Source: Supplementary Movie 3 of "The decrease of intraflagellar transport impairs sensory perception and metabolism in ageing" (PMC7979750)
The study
The authors work with the nematode C. elegans and ask how ageing relates to intraflagellar transport (IFT, the two-way carriage of cargo along ciliary microtubules) in sensory neurons, and to sensory perception and metabolism. DAF-19 is an RFX transcription factor that regulates IFT genes; daf-19c is the isoform specific to ciliary genes.

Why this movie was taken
It shows phasmid cilia of living worms overexpressing daf-19c (label 'daf-19c oe'), anaesthetised with levamisole. CHE-11, a core component of the IFT-A complex, is tagged with GFP at its own gene; the greyscale signal is CHE-11::GFP. Left panel: day 1 of adulthood (young); right panel: day 10 (aged). Spinning-disc confocal, ×100 objective; the methods give 200 ms exposures for 30 s, but the printed clock here runs from 0 to 20 s over 62 frames. Scale bar 2 µm. Wild-type and daf-2 mutant worms are in separate movies. The panels do not label which end of the cilium is the base.

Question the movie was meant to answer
In worms overexpressing daf-19c, how does CHE-11::GFP move along the cilium at day 1 and at day 10 of adulthood?

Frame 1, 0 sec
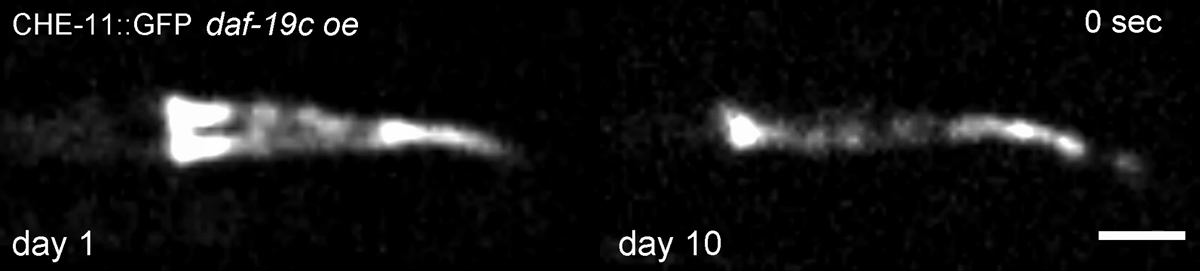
The phasmid neurons PHA and PHB sense chemicals in the worm's tail through cilia, which make no protein of their own and depend on IFT. Known from other work, kinesin-II and OSM-3 carry trains outward from the base along doublet microtubules. OSM-3 alone continues along the distal singlets, and dynein-2 brings trains back. CHE-11 rides in IFT-A, which is important for the return trip, so its GFP reports trains going both ways. Raising DAF-19c should boost IFT gene expression; the test is how trains move in young and aged cilia.

At day 1, CHE-11 is concentrated in two side-by-side pools, probably the bases of paired PHA and PHB cilia, with only faint signal in the dendrites behind. Beyond them, the close-up resolves separate patches in the middle segments, probably trains, and a brighter stretch fills the tapering outer part. That could be train accumulation, or two cilia converging and summing their signal. The day 10 cilium also keeps a basal pool, dimmer mid-shaft patches, a bright outer stretch and a separate spot near the tip. CHE-11 therefore still enters the aged cilium and reaches far along it, but one frame gives neither direction nor speed, and brightness between different worms is a weak comparison.

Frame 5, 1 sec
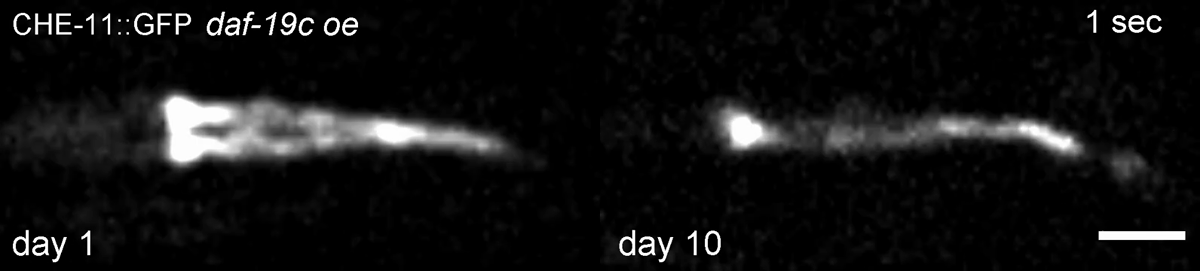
In the young cilia, trains carrying CHE-11 are travelling outward along the middle segments. Late in this interval, patches beyond the basal pools shift step by step toward the tip, and a bright knot entering the outer part advances with them. At roughly a third of a second per frame, they cover about 0.6-1 µm/s, near published speeds for kinesin-II and OSM-3 trains, though a few steps give only a rough estimate. The two strands are now separable until they converge, so overlap probably adds to the outer brightness, but the moving knot shows that some of it is travelling cargo. No inward run can be followed, so dynein-2's return leg is untested here.

In the aged cilium, two faint mid-shaft patches step tipward by about 0.5 µm over the first second, so outward transport is already visible there, at roughly 0.5 µm/s. CHE-11 also redistributes within the outer stretch. The basal pool and tip spot persist, consistent with slowly exchanging stores, but this is too brief to call the tip material stalled.

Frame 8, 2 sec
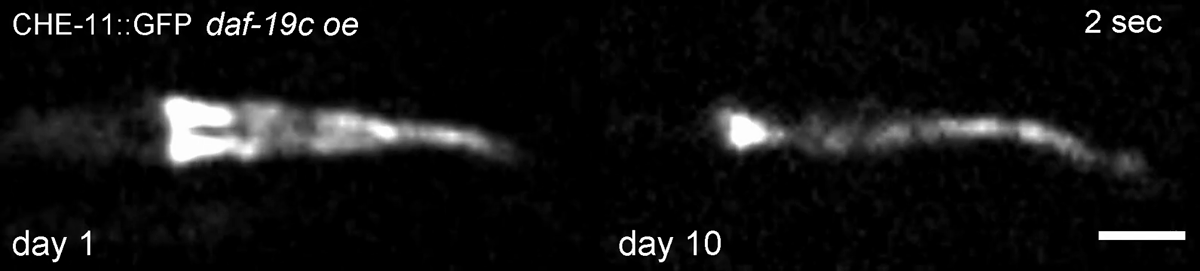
In the young cilia, a train carrying CHE-11 runs outward continuously, advancing about 1.2 µm from the middle segment to where the two strands converge. At roughly 1.2 µm/s, it matches published distal-segment speeds of about 1.2 µm/s (PMC3112216), so nothing here calls for faster motors. The patch brightens where the strands meet, through train merging or simple overlap of the two cilia. The previous bright knot loses its compact form as its front draws out about 1 µm along the outer segment, which spreads its cargo toward the tip. More patches follow from the base, so loading continues; no inward run is resolved.

In the aged cilium, trains also keep moving outward: a faint mid-shaft patch advances about 0.5 µm, and a patch in the outer stretch about 0.7 µm. At the end of that stretch, CHE-11 dims and spreads across the gap toward the tip spot. This suggests the spot is connected to the transport path and probably fed by outward trains, though inward release is not excluded.

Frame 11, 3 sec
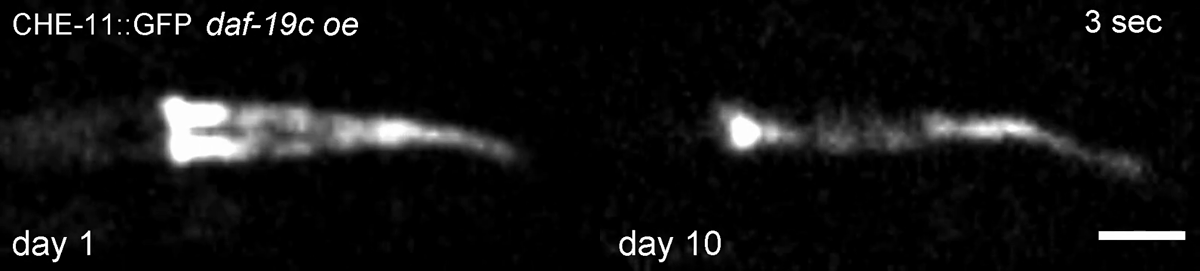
In the young cilia, the neurons keep launching IFT trains before earlier ones have cleared the middle segment. One CHE-11 patch advances about 0.6 µm along one strand while another travels roughly 1 µm along its neighbour, and fresh patches emerge from both basal pools behind them. These runs, about 0.6-1 µm/s, bracket the 0.75-0.8 µm/s published for middle segments, where kinesin-II and OSM-3 share trains (PMC3112216). The bright zone where the strands converge stays in place while trains enter it, as expected where two cilia overlap in the line of sight.

In the aged cilium, a faint mid-shaft patch moves outward about 1 µm and joins the bright outer stretch, continuing the outward transport there. That stretch dims at its outer end, while the tip spot fades into a thin continuous strand, arguing against a fixed deposit. The brightest outer material shifts about 1 µm baseward over the same second. Dynein-2 return is possible, but the arrival of new cargo behind while the outer end fades would look similar.

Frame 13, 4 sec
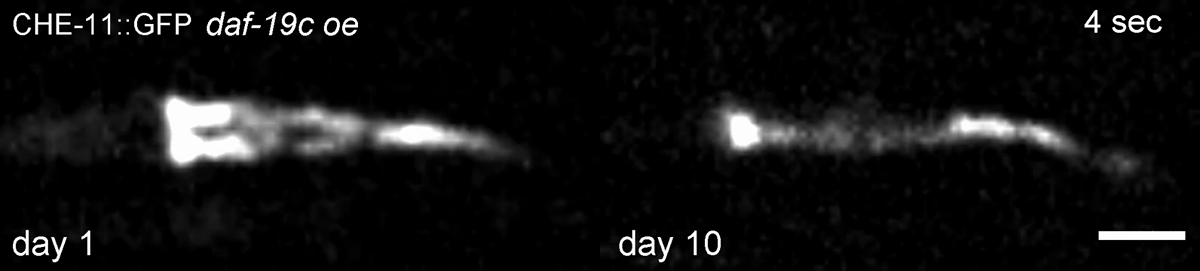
In the young cilia, a train that brightened where the two strands meet now travels on along the distal segments. The CHE-11 knot advances about 0.6 µm over two frame steps, roughly 0.9 µm/s, and a darker gap opens behind it. Overlap of the two cilia can set where signal looks brightest, but a knot that leaves the convergence must be travelling cargo. In this stretch OSM-3 probably does the pulling. Patches continue outward along both strands behind the gap, so trains arrive in bursts. The tip beyond the knot dims, which could mean dispersal or dynein-2 return, but no inward train is resolved.

The aged cilium gives better evidence of outward transport. Both ends of its bright outer stretch shift about 0.6-1 µm tipward, near 1 µm/s, and the stretch begins to separate into two patches, probably successive trains. The tip pool dims but persists across a gap. Nearer the base, a faint hump about 3 µm out holds its place.

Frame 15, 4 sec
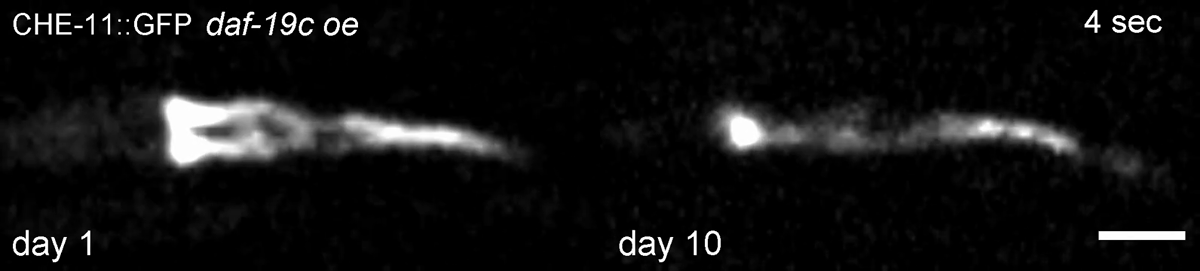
The young cilia bring the next train into the convergence while the one ahead carries on. A CHE-11 patch on one strand advances about 0.8-0.9 µm in two frame steps, roughly 1.2-1.3 µm/s, and joins the rear of the distal signal, closing the gap that separated them. The front of the following wave also moves up, leaving a new dark gap between waves. Meanwhile the front of the distal knot moves about 0.7 µm farther, near 1 µm/s, so the streak lengthens because a leading train pulls ahead as another arrives behind it, rather than because cargo stalls. OSM-3 probably drives both in this region.

In the aged cilium, the patches of the bright outer stretch step tipward together by about 0.3-0.7 µm, consistent with two or more trains following one another. Faint CHE-11 behind them advances from mid-shaft, so the stretch is being resupplied from the base side. The outer edge and dim tip pool scarcely move.

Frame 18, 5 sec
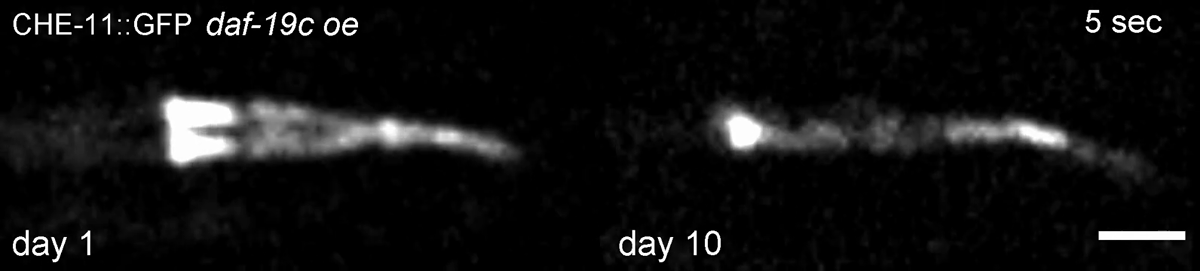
Trains in the young cilia close the gap between waves. The leading CHE-11 patch travels roughly 1 µm or a little more out of the middle segments and joins the bright zone where the strands meet, near 1.2 µm/s. Fresh patches follow, and one basal pool lengthens outward with a dimmer gap ahead of it, probably as the next train assembles. A bright spot at the convergence stays put as patches reach it, as overlap of the two cilia would produce. Beyond it, the front of the distal streak runs on to near the tip, and the streak thins into weaker patches as its cargo disperses or turns back. No inward run can be followed.

In the aged cilium, a mid-shaft train moves about 0.8 µm tipward in a second, with a fainter one following about 1.5 µm behind, so the middle of the old cilium is carrying trains in series. Faint CHE-11 again bridges the gap to the tip pool as the outer edge of the bright stretch dims. Cargo moving on toward the tip or dynein-2 return could each explain this.

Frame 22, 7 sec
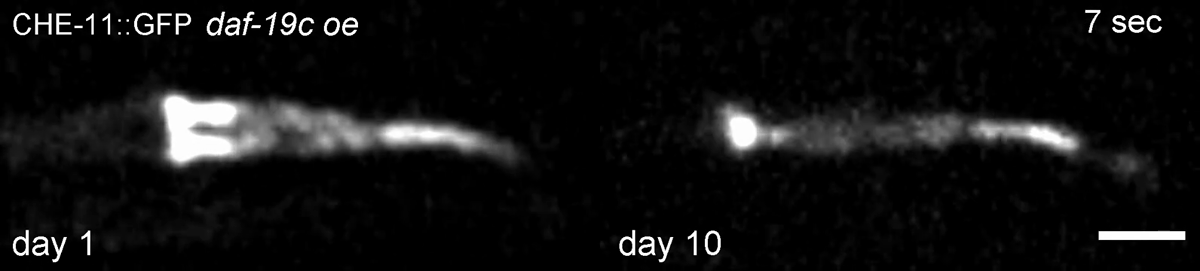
Both young and aged cilia send another wave of cargo outward. CHE-11 patches on the two day 1 strands advance nearly abreast behind a dark gap, their front moving about 1.2 µm in three frame steps, roughly 1.2 µm/s. By the end they close most of that gap, with further patches behind. Where the strands meet, signal first looks fixed, then shifts about 0.5 µm tipward and spreads into a streak. The train underneath travels steadily throughout, so the fixed spot is best explained by the two cilia overlapping there, with no need for a pause.

In the aged cilium, the leading mid-shaft train moves about 1.3 µm outward to the rear of the bright stretch, near 1 µm/s, a well-defined anterograde run. Ahead of it, the bright stretch shifts about 0.3 µm and its outer edge gains little, so cargo slows near the end of the stretch. The link to the tip pool fades, yet the pool persists. Dynein-2 return remains unresolved at either age.

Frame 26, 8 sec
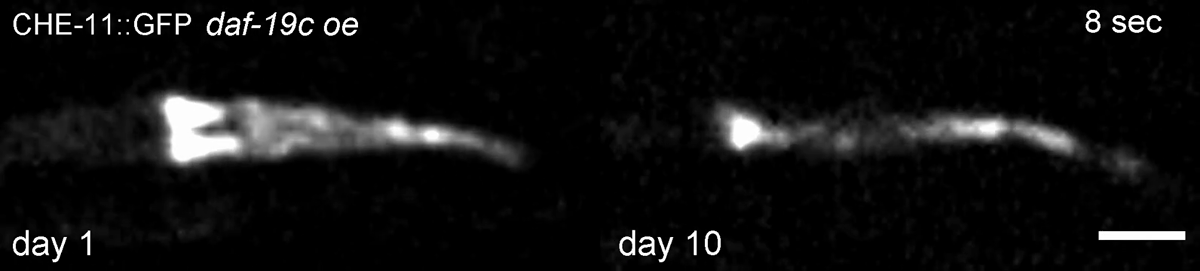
In the young cilia, arriving trains take the place of the cargo that was passing the convergence. The earlier streak moves out, its inner edge advancing about 1 µm, as CHE-11 from behind enters the zone where the strands meet. The gap between them soon fills, and two compact knots about 0.8 µm apart remain, probably successive trains in the same stretch. Farther out, signal thins but reaches closer to the tip, so some cargo probably got there. One basal pool shortens clearly as separate patches appear just ahead, probably newly released trains.

The aged cilium continues its outward run: the train from mid-shaft advances about 1.1 µm over four frame steps, roughly 0.8 µm/s, brightening behind the outer stretch. The outer stretch's inner edge shifts tipward while its outer edge stays put and dims. The faint hump about 3 µm from the base still holds its place as trains pass, more like a fixed feature, perhaps overlap with a partner cilium partly out of focus, than a train that has paused. No inward run can be followed at either age.

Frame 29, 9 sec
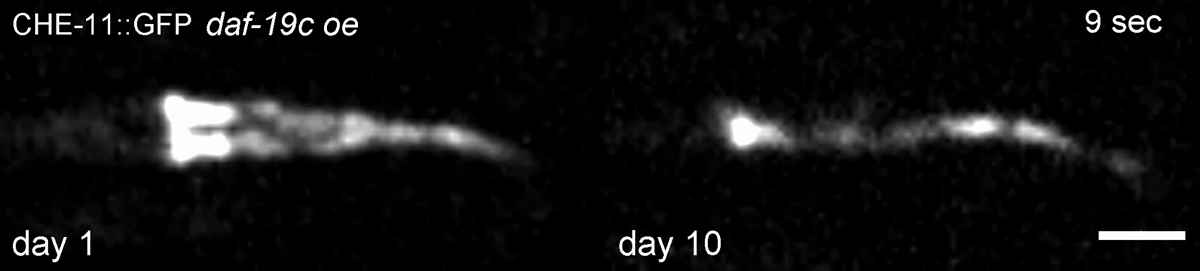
The young cilia send a train into the distal segment while the next one moves up to the convergence. The inner of the two CHE-11 knots advances about 1.3 µm, where OSM-3 probably pulls it, at roughly 1.3 µm/s. The outer knot spreads and loses its identity, and the tip ends slightly dimmer, so no lasting build-up appears there. Patches on both strands advance about 0.8-1 µm and collect in one spot where they meet, since trains on the two cilia now lie side by side. New patches follow from the basal pools.

In the aged cilium, the two outer patches blur together and separate again. The inner one moves tipward by about 1 µm at a steady pace while new cargo from mid-shaft takes its former place, so trains follow one another along the same stretch. The patch nearest the end of the stretch dims without moving on visibly. The faint hump nearer the base stays where it was, and dynein-2 return remains unresolved.

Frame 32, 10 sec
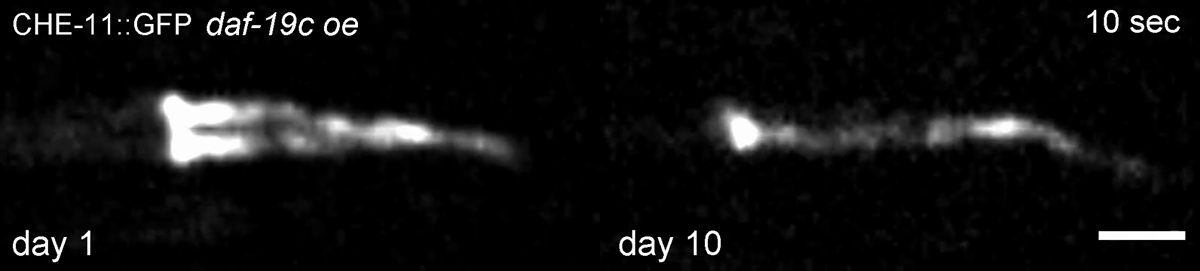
In the young cilia, a train passes through the convergence without delay. CHE-11 patches collected there from both strands become one intense knot as it moves on, probably because two trains are aligned or merged. The knot advances about 1.2-1.4 µm into the distal segment in three frame steps, at or slightly above 1.2 µm/s. The older outer knot flattens and the tip dims slightly, so its cargo disperses or leaves. Another patch reaches the convergence, and one basal pool extends outward. On one strand, a fainter patch seems to step about 1.3 µm baseward in the same second, near the 1.1-1.35 µm/s published for dynein-2 return (PMC3112216), but it is weak enough to be a change of patch.

In the aged cilium, the inner bright patch moves about 0.6 µm tipward, slowly at first. The outer patch shifts about as far ahead of it and dims, while faint signal strengthens across the gap to the tip pool. This favours outward delivery toward the tip over dynein-2 return. A fresh patch lies behind the bright stretch, and at the base a new train pulls away, covering only about 0.4 µm in the second, so it starts slowly.

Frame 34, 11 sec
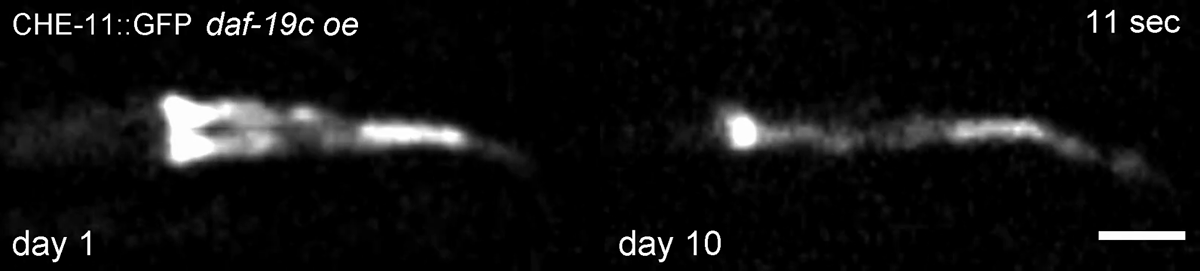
The young cilia now carry several trains outward together through the distal segments, packed closely enough to look like one convoy. The leading CHE-11 knot, the signal behind it and the patch last seen at the convergence all advance about 0.7-0.8 µm in two frame steps, roughly 1.1-1.2 µm/s. They end as one continuous streak, with a dimmer stretch behind. A patch on one middle segment covers only about 0.4 µm and brightens, while one on its neighbour fades as it moves about twice as far. Slower travel closer to the base would fit kinesin-II still sharing the load before OSM-3 takes over, but this contrast alone is too short to assign motors. One basal pool shortens as a patch separates ahead of it. Cargo beyond the convoy dims, by dispersal or unresolved dynein-2 return.

In the aged cilium, the bright patches blend into a longer stretch whose outer edge advances about 0.4 µm. The faint patch beyond also shifts outward and the tip pool brightens in place, strengthening the case for delivery to the tip. The train that left the base continues outward by about 0.4-0.5 µm.

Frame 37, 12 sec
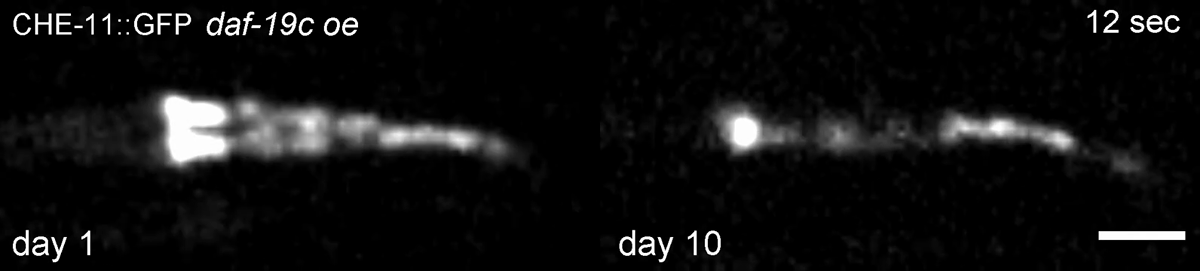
The young cilia spread out their distal convoy while the next trains come up behind it. The leading edge advances toward the tip, and the CHE-11 behind it dims and separates into patches, one of them near the tip. Some cargo therefore probably reached the tip, although return by dynein-2 could be mixed in. In the middle segments, brightness jumps about 1 µm toward the convergence in one frame step after a slower start; trains on the two strands replacing each other as the brightest patch would look like this. By the end, patches on the two strands lie abreast behind it, and fresh patches separate from the basal pools.

In the aged cilium, the outer edge of the bright stretch moves steadily tipward by about 1 µm, while a patch behind it advances and brightens at its rear: two steps of outward transport at once. The tip pool dims and the gap before it reopens, so its brightening at 11 s was not lasting accumulation. The train that left the base at about 9 s covers roughly 0.8 µm in this second, faster than at its start, and now lies about 3 µm out, over the stationary hump.

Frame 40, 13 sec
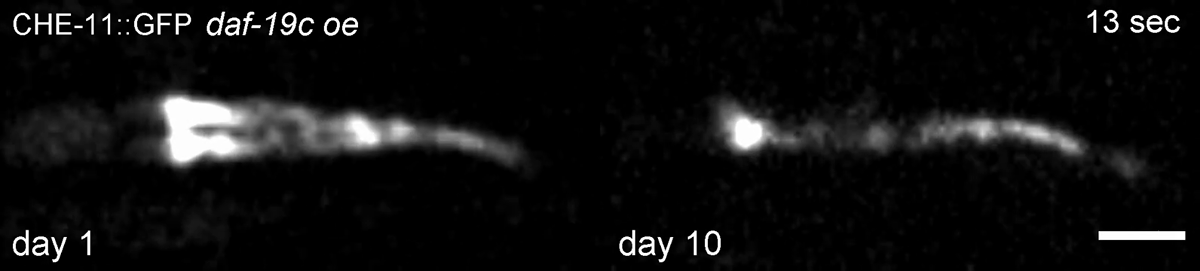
The young cilia bring trains from both strands together at the convergence. Paired CHE-11 patches, nearly abreast in the middle segments, advance about 1.2 µm in three frame steps, roughly 1.2 µm/s, and become one intense knot. Since the patches keep moving as they brighten, merging or alignment of trains where the strands meet explains the knot better than a fixed store. The weaker spot just ahead stays near one place as the gap narrows, as expected at the site where the two cilia overlap. Older distal cargo smooths into a dimmer strand reaching toward the tip, while both basal pools lengthen behind the departing wave.

In the aged cilium, the train crossing mid-shaft moves another 0.9 µm outward and leaves the stationary hump behind. It now travels at more than twice its starting speed, consistent with OSM-3 taking over from the slower kinesin-II, although neither motor is labelled. Ahead of it, faint cargo reaches the rear of the bright stretch, which becomes more even as its outer edge gains only about 0.2 µm. The dim tip pool persists, and no inward train can be followed at either age.

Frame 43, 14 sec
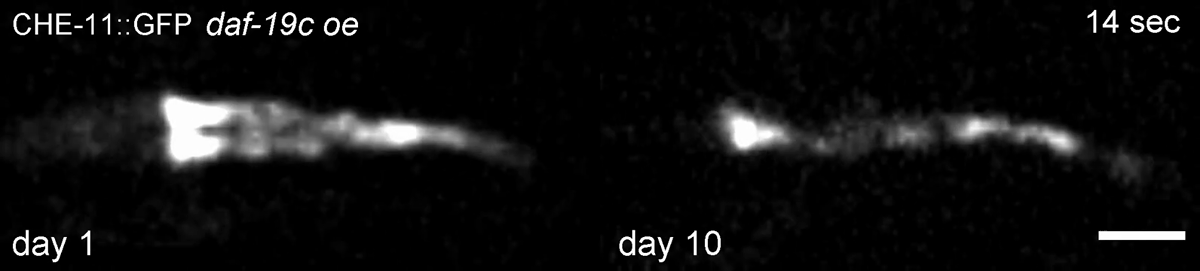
The young cilia carry the combined train into the distal segment, a little more slowly than the previous wave. The bright CHE-11 knot advances about 0.9 µm in three frame steps, roughly 0.9 µm/s, and lengthens, perhaps because the trains on the two strands do not travel exactly in register. The weaker patch ahead spreads outward and dims, as expected if its cargo disperses or overlaps with unresolved dynein-2 return. A second knot forms behind at the convergence but soon fades to a weaker patch, so brief alignment of trains on the two strands explains it better than accumulation. New patches fill the middle segments behind; one leaving the base covers only about 0.7 µm in the same second.

In the aged cilium, the mid-shaft train keeps moving outward, about 0.7 µm, while the patch ahead of it also shifts tipward, giving two trains in sequence. The last patch creeps about 0.5 µm to the edge of the bright stretch and goes no farther, so cargo slows or turns around there, although the dim tip pool shows that some material lies beyond it. The basal pool extends outward, probably as another train loads.

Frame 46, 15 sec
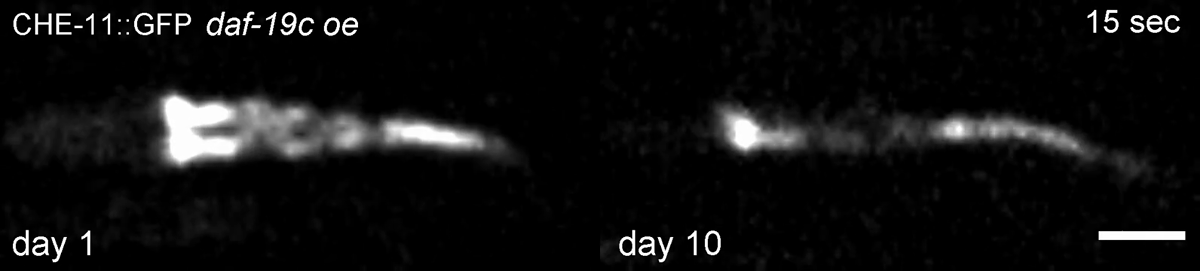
The young cilia keep delivering cargo through the convergence. A bright CHE-11 clump seems to hold its place where the strands meet for two frame steps, then draws out into a long streak, but the train it contains continues outward through the distal segment. The apparent hold is therefore best explained by successive trains brightening in turn where the two cilia overlap, rather than by cargo being kept there. Behind, a middle-segment patch moves about 0.8 µm in two frame steps, roughly 1.2 µm/s, and brightens as the strands meet, while one basal pool extends.

In the aged cilium, the same train advances by about 1.2 µm and brightens as it enters the outer stretch, at roughly 1.2 µm/s, its fastest so far. It started from the base at about a third of that speed, an acceleration that fits OSM-3 replacing kinesin-II as the main motor. The outer patch dims as faint CHE-11 bridges toward the tip pool, so some cargo probably continues past the edge where I suggested it might turn around. Dynein-2 return remains unresolved at either age.

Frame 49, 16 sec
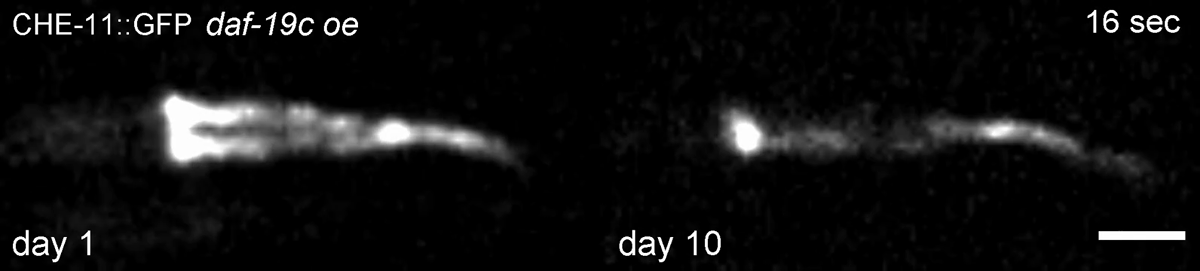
The young cilia move the earlier cargo outward and bring the next train into its place. A CHE-11 patch advances about 1.0 µm over three frame steps, roughly 1 µm/s, and becomes an intense, compact knot on reaching the point where the two strands overlap. Cargo from the two strands probably aligns or merges there. The older clump moves outward about 0.8 µm and fades into a streak. More patches follow on both strands. One basal pool lengthens while its neighbour shortens, so the two cilia load and release trains independently.

The aged cilium sends its bright train about 1 µm outward at a steady pace, near 1 µm/s, with fainter cargo following. The recent basal extension gives way to a compact pool with a weak patch beyond it, consistent with the train I suspected was loading being released. The outer edge ends near where it began and the tip pool persists. No inward run can be followed at either age.

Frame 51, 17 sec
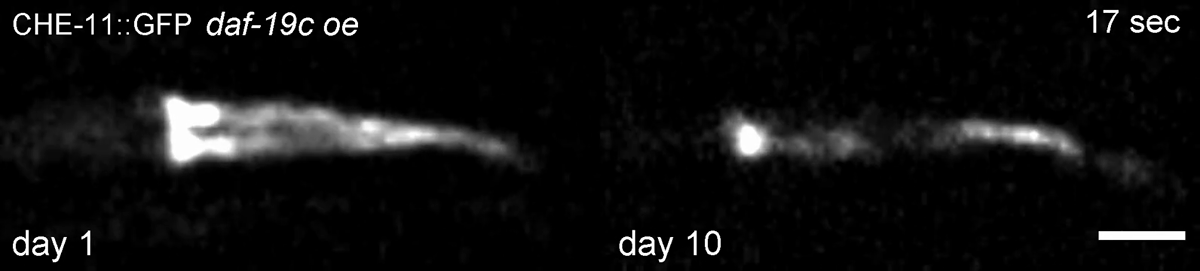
The young cilia bring a paired set of trains into the convergence as the cargo ahead moves on. CHE-11 patches on the two strands advance nearly abreast by about 0.6-0.7 µm in two frame steps, roughly 1 µm/s, while a patch behind covers only about 0.4 µm, as slower travel nearer the base would produce. The intense knot shifts slightly, then fades into a tapering streak as a weaker distal patch moves about 0.7 µm tipward. This quick loss argues against a lasting store; spreading cargo or trains falling out of alignment could both explain it. The basal pool that had been extended now shortens with dimmer signal beyond, probably because its train has moved off, while the neighbouring pool lengthens again.

In the aged cilium, a faint patch beyond the base shifts outward, and the train in the outer stretch advances about 0.7 µm, near 1 µm/s. The outer edge stays put and the gap to the tip pool reopens, so cargo probably slows or disperses there; hidden dynein-2 return remains possible.

